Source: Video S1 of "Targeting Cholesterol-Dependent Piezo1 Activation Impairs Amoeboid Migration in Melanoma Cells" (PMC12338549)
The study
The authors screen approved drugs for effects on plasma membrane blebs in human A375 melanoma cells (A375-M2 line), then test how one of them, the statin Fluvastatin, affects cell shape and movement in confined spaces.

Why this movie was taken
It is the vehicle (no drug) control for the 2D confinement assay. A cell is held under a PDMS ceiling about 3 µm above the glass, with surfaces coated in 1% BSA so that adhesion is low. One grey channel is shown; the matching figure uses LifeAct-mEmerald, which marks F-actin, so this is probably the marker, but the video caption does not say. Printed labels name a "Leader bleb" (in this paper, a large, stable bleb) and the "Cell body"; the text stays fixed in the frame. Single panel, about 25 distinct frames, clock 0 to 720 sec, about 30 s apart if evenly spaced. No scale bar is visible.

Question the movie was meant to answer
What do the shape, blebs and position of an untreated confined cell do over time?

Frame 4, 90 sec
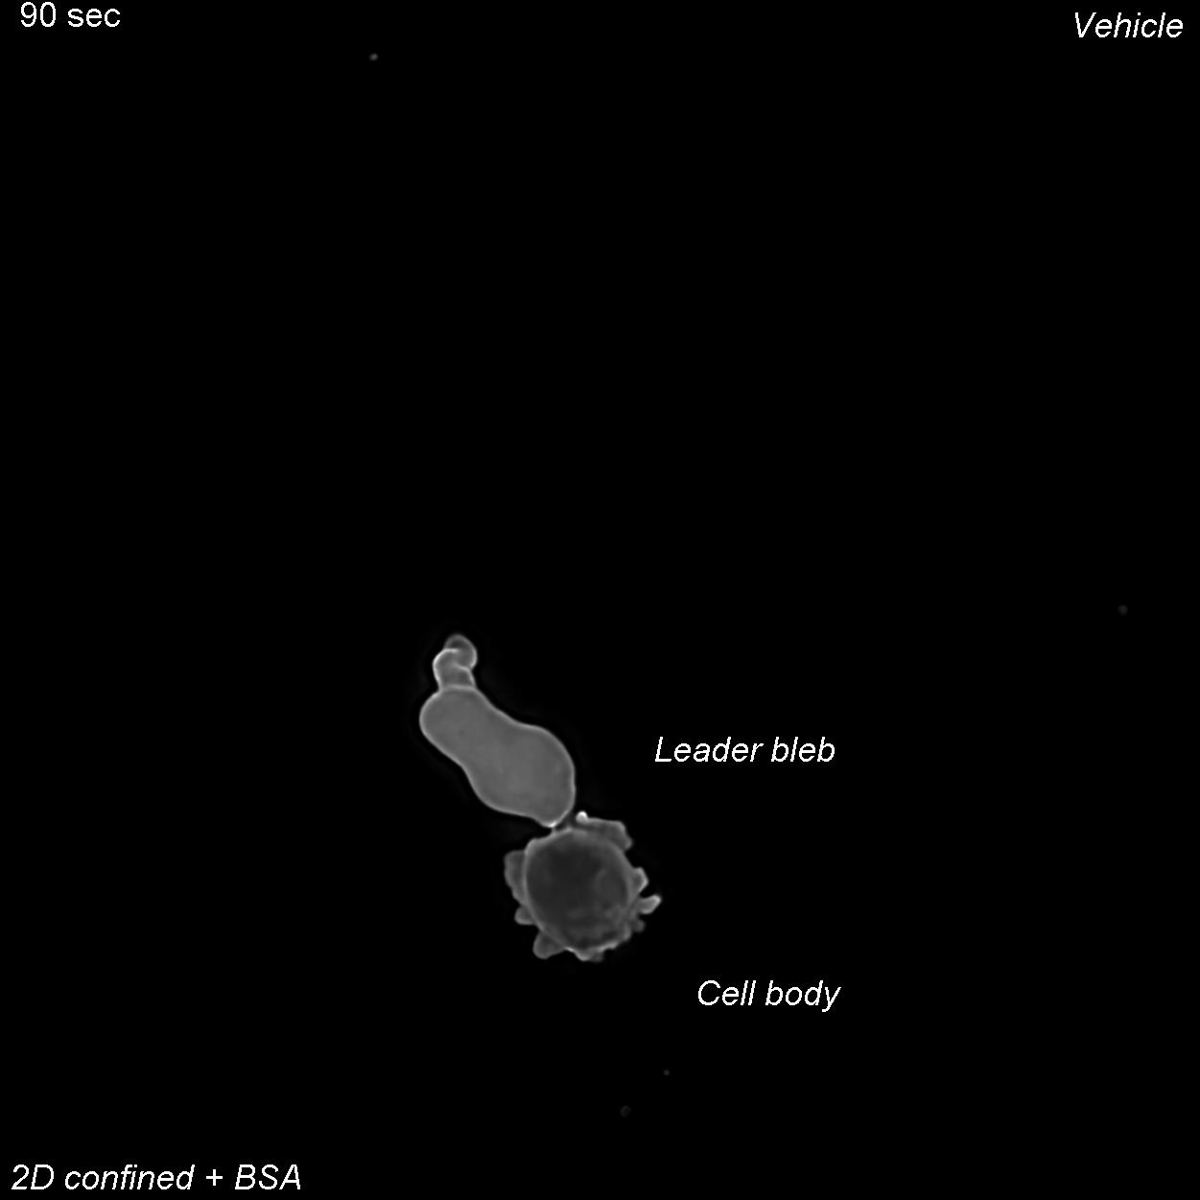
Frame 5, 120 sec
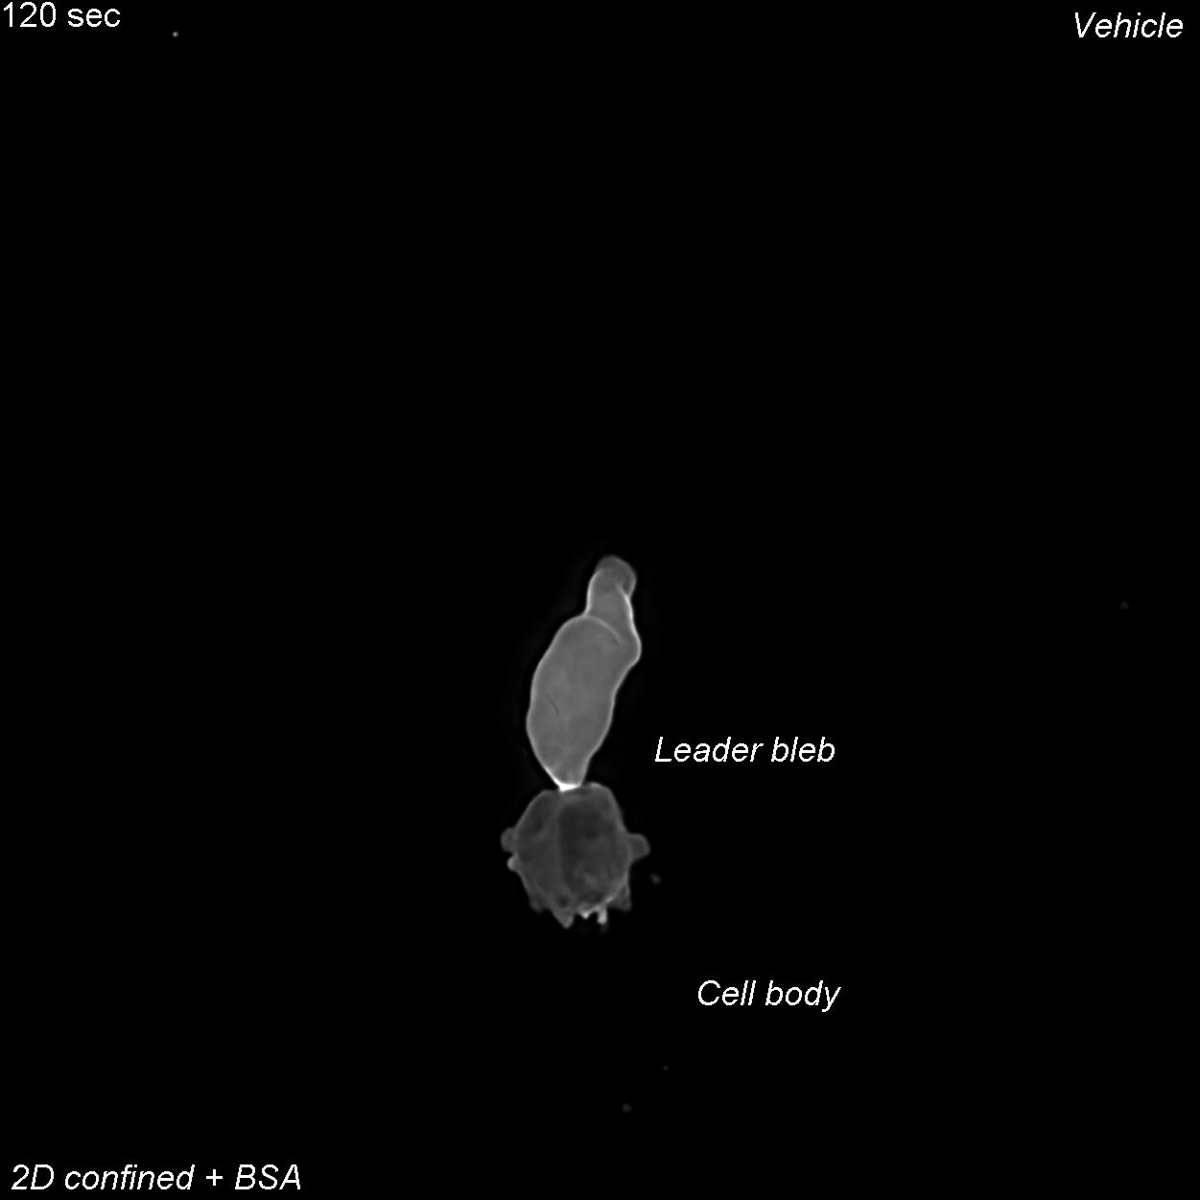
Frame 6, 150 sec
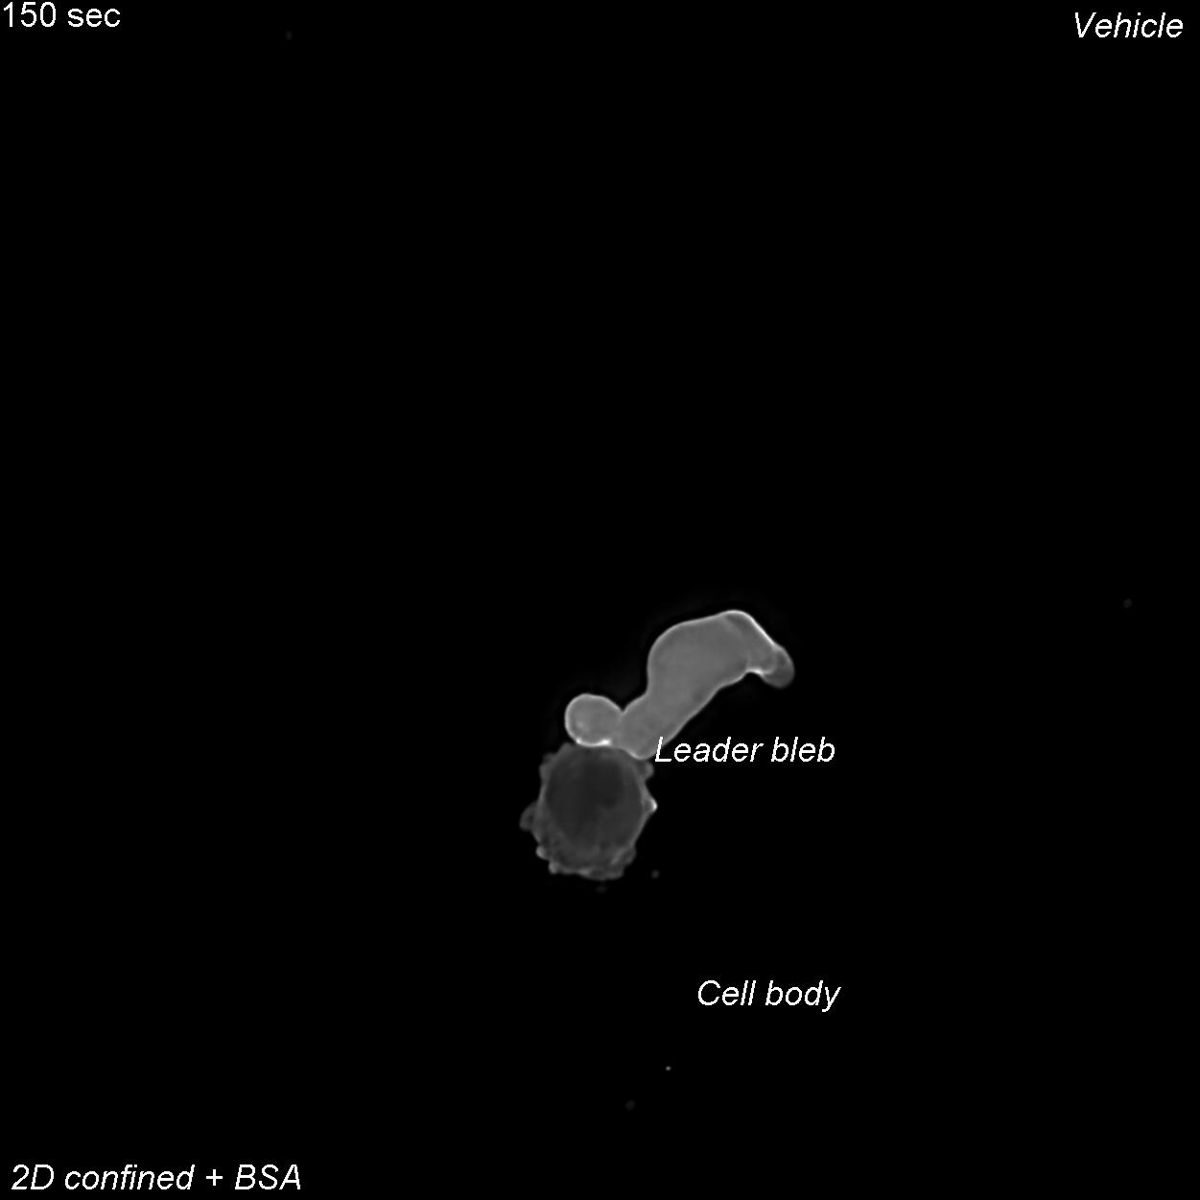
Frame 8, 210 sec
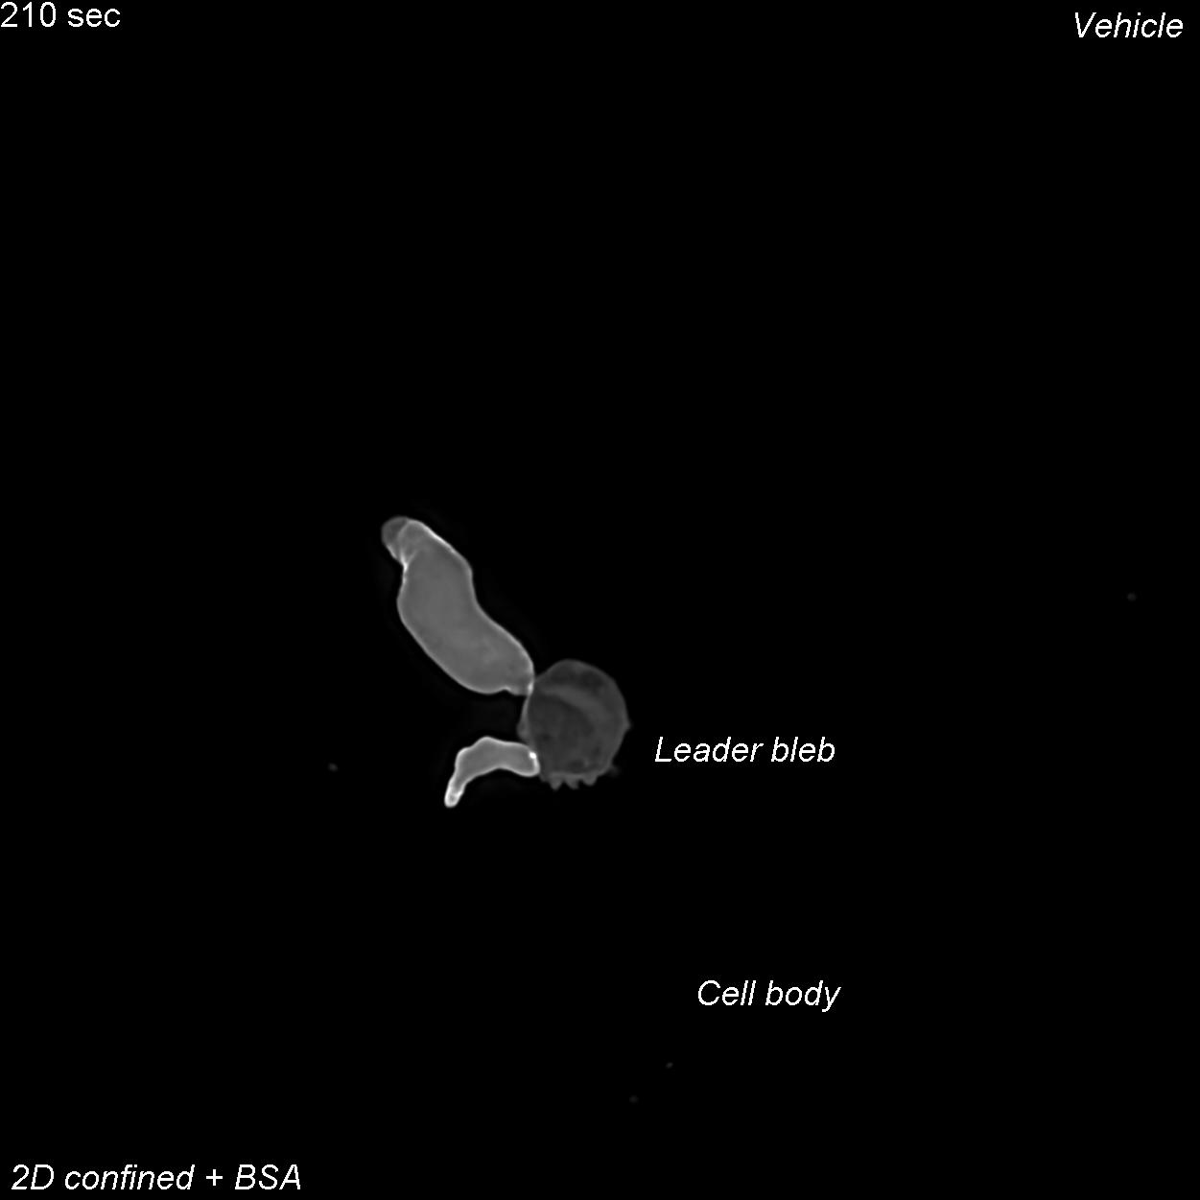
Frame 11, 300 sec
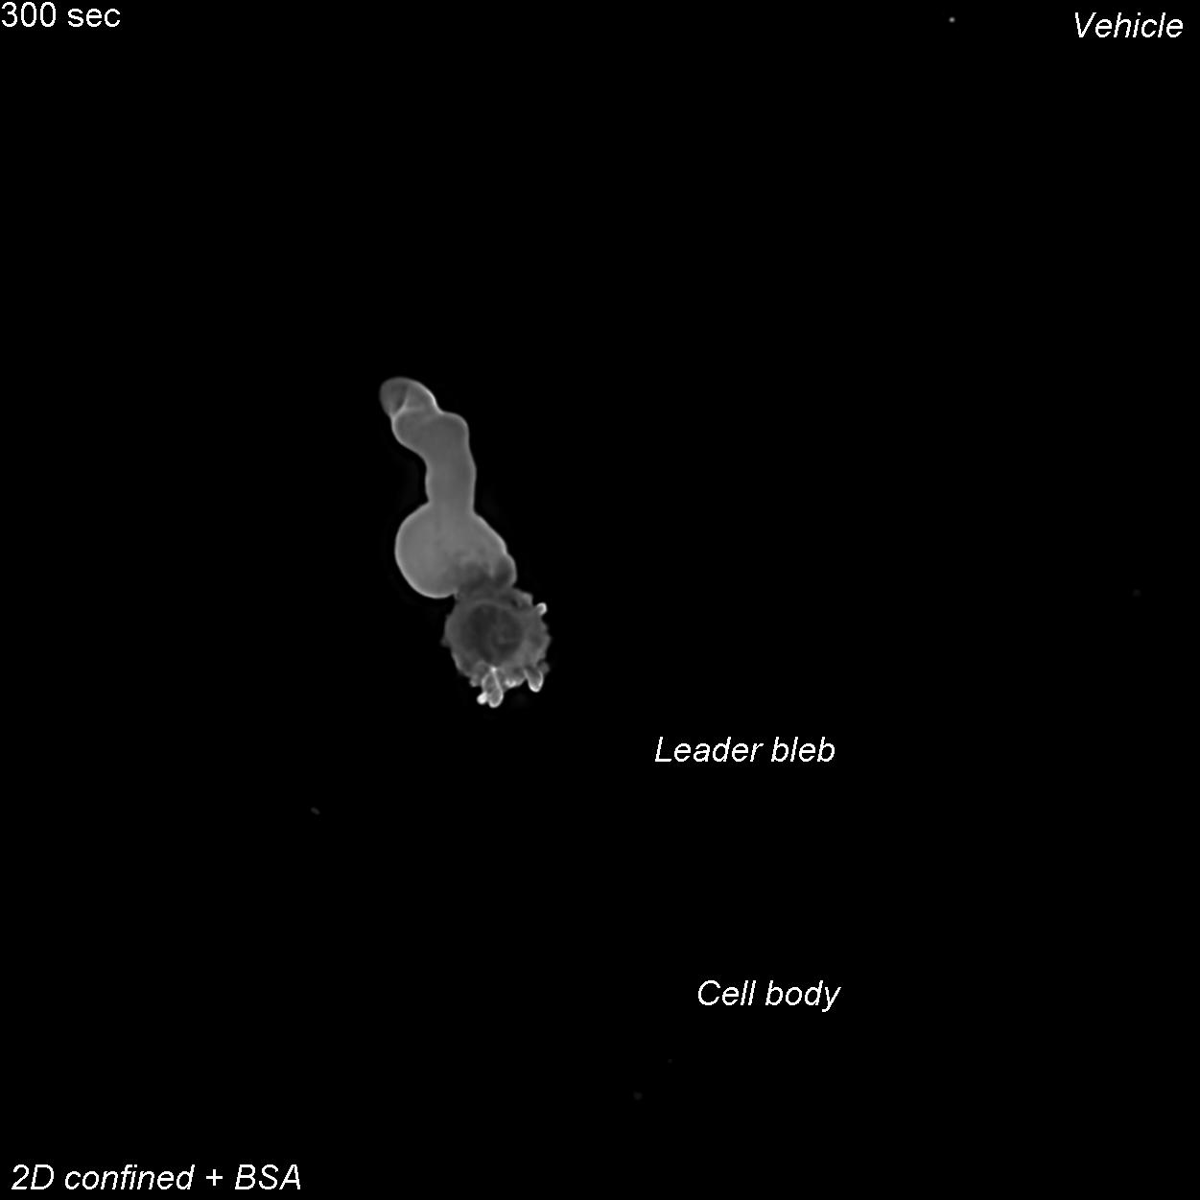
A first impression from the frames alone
Leader bleb may run a repeating gather-and-breach cycle of about 2 to 2.5 minutes. Seen: the leader bleb gathers into a compact lobe at 60 sec (strong rim), 180 sec (lobe pressed on the body), 330 sec (smooth pear) and 480 sec (rough-edged lobe). A narrow extension with a dim cap is present at the same time (180, 480 sec) or by the next frame (90, 360 sec), and the main volume is then found in a longer or relocated bleb. The spacings are 120, 150 and 150 sec. Known: ordinary blebs cycle through detachment, cortex regrowth and contraction, but a leader bleb is usually described as stable. Inference: the leader bleb may be a slow relaxation oscillator. Its cortex would rebuild, contract as a whole, rupture at the weakest point and refill. The notes describe each episode but not the regular spacing. Only four events at 30 sec sampling, so the regularity could be chance.

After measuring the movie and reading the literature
Leader bleb changes shape irregularly; no proven rhythm
In one untreated squeezed melanoma cell, the big leading bleb shortened into a compact lobe at three of four reported moments in twelve minutes, but the episodes differ from one another and no rhythm could be told from chance.

The tests that would decide this (many untreated cells, frames 1-3 s apart, a myosin marker) cannot be run on these files. What follows concerns one untreated cell.

A melanoma cell squeezed under a low-adhesion ceiling moves behind one large bleb, usually called stable. The first reader saw it gather into a compact lobe at 60, 180, 330 and 480 s and proposed a slow oscillator: cortex rebuilds, contracts, ruptures and refills.

Three of the four moments are real whole-bleb shortenings, with lengths little affected by threshold. But they are not one kind of event. At 60 and 330 s the bleb rounds up while projected area changes by only about -4% and +2%. At 180 s the main lobe loses 24-44%, depending on a hand-drawn cut, and the next leader bleb lies on the opposite side, which looks like replacement or redirection. At 480 s the bleb with its extension is among the longest seen. A dim nucleus-like region entering the bleb confounds the 330 s episode.

The mechanism is untested. Rim signal just before the events is above the median in only two of four cases. At the events it is above the median in three of four, which favours the reader, but display brightness drifts, so this is soft. A tip cap appears in about 19 of 22 frames by eye, so it hardly marks a phase, although it is absent at 60 and 330 s.

Regularity is not shown. None of six measures gives a significant rhythm. Length, length/width and circularity lean weakly positive at 120 s, but this vanishes when the two hand-split frames are interpolated. Event spacing gives uncorrected p values of 0.037-0.131, on events chosen by eye. A weak rhythm would usually be missed (power 29%). The Fluvastatin cell shows none, though its segmentation is approximate.

Sampling limits everything: in unconfined A375 blebs actin returns in about 5 s and myosin at about 30 s (PMC4522647).

The source paper prints two of these shapes in Figure 1D and plots phenotype, speed and directionality in Figures 1, 5 and S1. Elongated blebs that nucleate, expand, persist and retract are already described in the same cells under the same confinement (PMC13364714), and the same laboratory notes frequent shape fluctuation (PMC9053814).

My conclusion: irregular remodelling of a known kind of bleb. The only new element, a regular period, is undemonstrated and not excluded (about 6%).

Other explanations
1. Slow relaxation oscillator of the whole bleb cortex (about 7%). For: even spacing of chosen events, weak positive autocorrelation, rim above median at 3 of 4 events. Against: unlike episodes, rim not consistently raised beforehand (2 of 4), 0 of 6 measures significant, no rhythm in the statin cell.
2. Nucleus-driven reshaping of the 330 s episode (about 40% that it contributes, inferred; no nuclear marker). For: a dim nucleus-like region enters the bleb from 300 s while bleb area rises from about 14,600 to 20,000 px. Against: cannot explain 60 or 180 s.
3. Contact with debris or uneven ceiling (about 5%). No obstacle is seen, but there is no brightfield.
4. Artefact (about 5%). The lengths are stable over thresholds and no frames repeat. The displayed body median varies from 47 to 86, so rim comparisons between frames are soft.

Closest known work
Nearest: PMC13364714 (opened by keyword). Same A375M2 line, 3 µm low-adhesion confinement; defines a bleb cycle of nucleation, expansion, persistence and retraction, measures elongated bleb length at each time point, and separates dynamic (under 25 min) from leader blebs (over 25 min). Differs: no two-minute gather-and-breach period in the passages read. Left as new: only the suggested regular spacing, which is not demonstrated here.
PMC9053814 (opened by keyword): same laboratory; frequent fluctuation in cell shape, blebs appearing and disappearing between frames; largest-bleb shape descriptors, no period in the passages read.
PMC4522647 (opened by keyword): order of ezrin, actin and myosin in A375 blebs; leader bleb described.
PMC8253594 (opened by keyword): cofilin-1/ADF in bleb retraction.
PMC4328143 (opened by keyword): random contractility fluctuations lead to stable-bleb polarization, described as a steady state.
PMC8982894 (abstract only): periodic contraction waves in mouse embryos.

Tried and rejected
- Rhythm in six measures (length, L/W, circularity, lobe aspect ratio, rim, rim/core): 0 of 6 significant against shuffled or AR(1) data.
- Dependence on hand-split frames 6-7: the weak positive autocorrelation disappears without them.
- Threshold dependence of length: small.
- Rim brightening before gathering: above the median in 2 of 4.
- Tip cap as a breach phase: present in most frames, scored by eye and unblinded.
- Statin cell: no rhythm; a first script returned nothing and is not used.
- Searches for whole-bleb oscillation in confined cells: nothing matching.

